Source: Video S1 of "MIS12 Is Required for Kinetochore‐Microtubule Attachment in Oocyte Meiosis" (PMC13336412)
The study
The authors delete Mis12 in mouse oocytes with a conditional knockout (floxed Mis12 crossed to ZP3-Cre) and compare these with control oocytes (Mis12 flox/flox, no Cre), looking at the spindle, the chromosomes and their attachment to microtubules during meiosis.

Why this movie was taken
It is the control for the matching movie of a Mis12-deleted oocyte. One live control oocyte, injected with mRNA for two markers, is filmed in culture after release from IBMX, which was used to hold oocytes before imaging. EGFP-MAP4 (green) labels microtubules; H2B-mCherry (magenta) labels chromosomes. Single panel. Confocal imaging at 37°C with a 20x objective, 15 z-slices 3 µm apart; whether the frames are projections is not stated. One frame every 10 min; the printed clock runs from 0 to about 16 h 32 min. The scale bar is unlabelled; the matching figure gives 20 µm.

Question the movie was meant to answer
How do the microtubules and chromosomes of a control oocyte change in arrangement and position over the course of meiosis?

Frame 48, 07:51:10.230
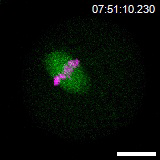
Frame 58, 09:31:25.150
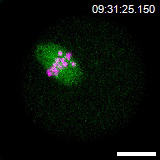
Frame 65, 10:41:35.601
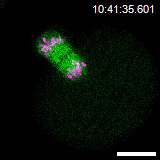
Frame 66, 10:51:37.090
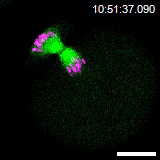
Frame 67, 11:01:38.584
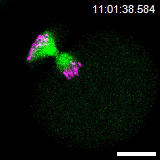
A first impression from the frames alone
A tight metaphase I plate loosens for nearly two hours, then re-tightens within ten minutes of anaphase. The frames show a compact bivalent band near 7 h 51 min. It widens with separate bivalents on both sides by about 8 h 51 min, stays open at 9 h 31 min, and is compact again at 10 h 22 min, just before two sets appear. Spindle length is nearly constant, so tilt alone explains it poorly. Inference: Aurora B/C destabilizes attachments even in a control, or forces during migration disturb biorientation, and renewed alignment helps satisfy the checkpoint. Another control oocyte reportedly also loosened its plate, so any knockout misalignment must be judged against this baseline.

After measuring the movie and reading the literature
Lined-up egg chromosomes loosen, then partly regroup
In one normal mouse egg, chromosomes already lined up in a tight row spread out again over about an hour and a half, most clearly at one edge of the row, and only partly drew back before separating; in a second control egg the row also loosened but was still loose when the chromosomes separated.

What could not be tested comes first. The movie has no z-stack, kinetochore marker, kinase or checkpoint readout, so why the plate loosens is unknown, and tilt can be limited only by shape.

In this control oocyte the metaphase I plate is thinnest near 7 h 51 min (SD along the spindle axis 2.43 px), widest near 9 h 21 min (4.27 px), and about 3.2 px just before the homologues separate. The opening holds at several thresholds and is plain by eye. The closing is slower and smaller than reported: some 30-40 min, incomplete, and due largely to the splayed edge returning. With that edge left out, the remaining plate goes from 2.68 to 3.62 and stays at 3.49 px (frames 48, 57, 63). Loosening is confirmed, re-tightening only in part.

Steady spindle length does not rule out tilt, since 20-25° would shorten it by only 2-3 px. Shape helps more. At frames 57-58 one edge is 1.7 times as spread as the centre, which a tilted disc almost never gives. Yet the first jump, at frames 52-53, has the very shape that tilt gives (ratio 0.84-0.96), and frame 50 reaches 1.46 while the plate is still fairly tight. I conclude that bivalents at one edge really moved, probably on top of some tilt.

Movement toward the cortex does not explain it simply: the plate is widest while the spindle is slowest. But the inverse link is not significant under circular shifts (p 0.095) and absent in Movie 5, so I claim no link either way.

Loosening appears in 2 of 2 control movies. In Movie 5 the plate loosens early (4.18 to 8.52 px), tightens in part, loosens again, and enters anaphase with a chromosome off the plate. So partial re-tightening before anaphase is 1 of 2, and cannot be called a requirement. Movie 5 may also carry Nuf2. Of the other movies opened, one rescue fluctuates slightly, one is never tight, and two deleted oocytes cannot be tested.

The passages read of the source paper call control alignment normal and describe one maximal width per oocyte; its figure images could not be opened. The nearest paper, PMC4319955, tracked control mouse chromosomes oscillating within 8 µm of the equator, with alignment kept to anaphase. Excursions here reach 5.5 µm, inside that range. What is left as new is small: a compact plate can visibly re-open late. Practical point, inferred: a maximum-width score in controls depends on when it is taken.

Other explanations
1. Tilt of a flat plate: as sole cause 0.12, since it does not give the edge splay of frames 57-58. As a contributor about 0.6: frames 52-53 have the tilted shape and the rest of the plate widens too.
2. Migration forces: 0.08. In-plane speed is lowest (0.22-0.27 µm/10 min) at frames 55-58, when the plate is widest, against simple strain. But the inverse link (rho -0.80) falls to -0.57 with the unweighted measure and is not significant under circular shifts (p 0.095); Movie 5 shows none (rho -0.15, p 0.41). No link to migration, either way, is claimed.
3. Early parting of one bivalent's two partners near the same edge: 0.08; chromosomes not individually resolved.
4. Threshold, noise, saturation: under 0.05 for the loosening.
5. Light damage or marker overexpression: untestable here; could act with any of the above.
6. Renewed alignment is needed to satisfy the checkpoint: 1 of 2 controls (Movie 5) entered anaphase without it, and the meiosis I checkpoint is reported weak to a few misaligned chromosomes; a check argues it is robust even to one bivalent in a half-oocyte. Unsettled, no checkpoint readout here.

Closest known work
Nearest: PMC4319955 (opened, passages). Mouse oocytes, 3D kinetochore tracks; control chromosomes oscillate within 8 µm of the equator, alignment maintained until anaphase I. Same: control oocytes, excursions of this size. Left as new: only that a compact plate visibly re-opened for about 90 min late in metaphase I, loosening in 2 of 2 controls.
PMC3898714 (opened): weak checkpoint response to a few misaligned chromosomes in meiosis I. Bears on Movie 5.
PMC3220673 (opened): a single bivalent in a half-oocyte holds the checkpoint; early attachment errors corrected by Aurora B/C. Different question.
PMC8280194 (opened): securin and cyclin B1 destruction begins before full alignment. Different question.
PMC6680117 (abstract only): stable attachments in metaphase II.
PMC7363986 (abstract only): Aurora B/C not separated from attachments in meiosis I, the reader's proposed mechanism.

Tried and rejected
Dropped: a link between a migration pause and plate opening (not significant here, absent in Movie 5). Dropped: 're-tightens within ten minutes' and 're-tightening is needed before anaphase'. Dropped: constant length as proof against tilt. Tilt as sole cause disfavoured by shape at frames 57-58 but kept as a contributor because frames 52-53 fit it. Threshold artefact tested. Blob tracking too coarse. Ten PubMed Central searches found no paper on late plate re-opening; they cover titles and abstracts of open papers only.

